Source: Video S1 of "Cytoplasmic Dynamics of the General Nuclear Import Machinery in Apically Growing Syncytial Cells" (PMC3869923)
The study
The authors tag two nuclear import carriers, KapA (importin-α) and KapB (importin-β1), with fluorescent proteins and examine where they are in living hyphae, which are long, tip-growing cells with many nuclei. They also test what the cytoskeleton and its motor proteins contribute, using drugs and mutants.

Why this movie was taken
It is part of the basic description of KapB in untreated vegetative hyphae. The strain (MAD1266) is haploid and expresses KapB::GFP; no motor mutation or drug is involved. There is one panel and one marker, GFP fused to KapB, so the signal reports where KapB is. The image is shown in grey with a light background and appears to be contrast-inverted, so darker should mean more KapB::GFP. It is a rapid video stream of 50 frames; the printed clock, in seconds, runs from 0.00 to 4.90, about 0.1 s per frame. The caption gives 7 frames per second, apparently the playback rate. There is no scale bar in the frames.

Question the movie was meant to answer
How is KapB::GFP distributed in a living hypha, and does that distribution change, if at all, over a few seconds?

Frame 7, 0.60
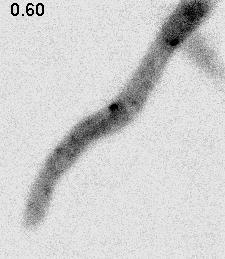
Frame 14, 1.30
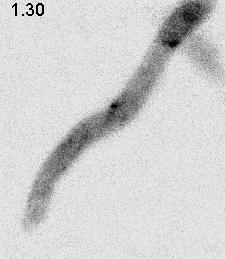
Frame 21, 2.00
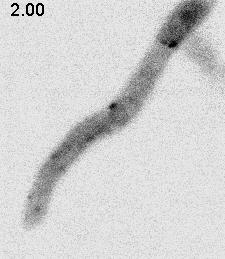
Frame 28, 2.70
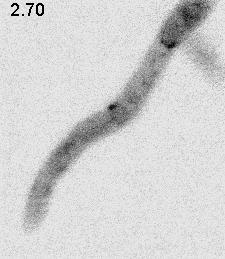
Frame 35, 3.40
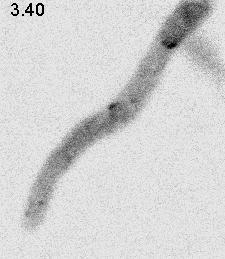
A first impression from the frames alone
A nuclear import carrier makes a long, fast tipward run on a discrete particle. Seen: a KapB concentration leaves the bend region at about 1.30 and is clear from 1.60 to 2.10. A probable continuation reaches the last part of the hypha by about 3.30. Established: soluble importin-β1 can reach nuclei by diffusion, so a punctate carrier running away from the nearest probable nucleus is not needed for ordinary import. Inference: KapB may ride a motile organelle such as an early endosome, or a motor complex, perhaps to spread the carrier or to serve a non-import role. The notes report that loss of the kinesin-3 UncA leaves mostly stationary spots, and kinesin-3 is known to move early endosomes in fungi. The weak stretch around 2.30 to 2.40 leaves the link between segments unproved.

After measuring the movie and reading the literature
Import carrier speck runs tipward, as already published
In the one hypha filmed, one small speck of the nuclear import carrier KapB ran about 12 micrometres toward the tip in about two seconds, and the source paper already shows this movie's kymograph with runs of this kind traced on it.

What cannot be tested comes first: this movie carries one marker, so it shows that KapB moves, not what moves it. 

KapB is the importin-beta1 of Aspergillus nidulans. Most of it is spread through the hypha; some sits on small specks. The first reader saw one speck leave a bright cluster at a bend and run toward the tip. In this one hypha that run is real. I followed it from 1.30 to 3.20 s over 108 pixels; its mean signal was 6.1 robust SD against at most 3.9 in shuffled frames. The faint stretch near 2.3 s also beat its null (5.3 against 4.0), so the two parts are probably one particle, with about a 12% chance that some link is wrong. A spot then stays near 23 pixels from the tip and drifts back. Three more tipward runs and one retrograde run appear in the same cell. Whether the speck began at the cluster or passed it is undecided: I found nothing upstream, but the cluster hides that stretch. 

Motor transport on microtubules is the best explanation, resting on the paper's drugs and mutants. In the other movies, fast straight lines appear in 3 of 3 hyphae with kinesin-3, only one line in S3 and in the tip half of S4, and long fast runs in 0 of 2 hyphae without it. The KapB movie without kinesin-3 still has short, slow movements, so that motor is not shown to be the only one. 

The endosome idea has mixed support. The authors did that two-colour test and call the shared pool minor. My measurement in their movie agrees in part: a small excess correlation (0.125; time-shifted maximum 0.112) and RabA signal along the one KapB line in the tip half, but no KapB excess along two RabA lines, and no RabA excess for the line found in the whole hypha. 

None of this is new. Figure 2A, lower inset, is the kymograph of this movie and its diagram draws this kind of trace; Figure 4B shows KapA and KapB moving together. Importin specks in axons move both ways, but seldom in such uniform runs. 

One loose end: by the printed clock and figure scale the run goes about 6 micrometres per second, some twice the stated mean of 2.56. One run in one cell cannot separate a fast cell from a calibration error. The observation is correct, but already published.

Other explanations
1) Unrelated specks joined: for, faint frames 24-25 and 32-33 and another particle near the tip; against, 3 of 3 segments exceed shuffled maxima and the spot keeps its lane. About 12% that at least one link is wrong. 2) Noise, drift, bleaching: against, shuffled nulls, fixed cluster stays put, both directions. Under 2%. 3) Flow or diffusion: against, opposite runs in one hypha; benomyl sensitivity in the paper. About 2%. 4) What carries KapB, given transport: a motor complex such as dynein/dynactin (paper: KapA binds NudK; many RabA-negative patches) about 45%, untestable here; RabA endosome about 35%; another organelle about 20%. The paper's fractionation finds KapB in the soluble and in the membrane pellets, which fits either.

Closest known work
PMC3869923 (opened, the source): same movie and kind of run, plotted; differs in the drawn start. Nothing new is left except an unexplained speed. PMC11982482 (opened): importin KPNA1 and importin beta1 puncta in mammalian axons move both ways; unlike here, mostly stable or bidirectional, uniform runs rare, mostly not co-migrating. PMC9882315 (opened): Woronin bodies hitchhike on early endosomes in A. nidulans, long runs about 1.7 um/s; other cargo. PMC9802684 (opened): early endosomes in A. nidulans, plus-end movement by kinesin-3; the passages read concern no karyopherin. PMC2718615 (opened): model of importin-dynein injury signals in axons, retrograde only. PMC4148197 and PMC3282709: opened, search words not matched, so known from abstracts only.

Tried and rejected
Track entering the cluster from the distal side: none above null, cluster masks it. Joining the run to the particle reaching the tip dome at frames 31-37: different lane (offset 3-5 vs 15-17), rejected. First S3 analysis failed by bad normalisation (thresholds 82, 274) and was replaced. First S4 RabA null was uninformative (threshold 5.97); with clipping, 2 tip-half lines pass, but in the whole hypha none does. S3 panel correlation 0.40 (shifted max 0.07) shows shared movement of both karyopherins, though bleed-through is not excluded. Bleed-through in S4: the static GFP peak rises about 15-16 grey levels, red by 2-10, so not cleanly excluded.

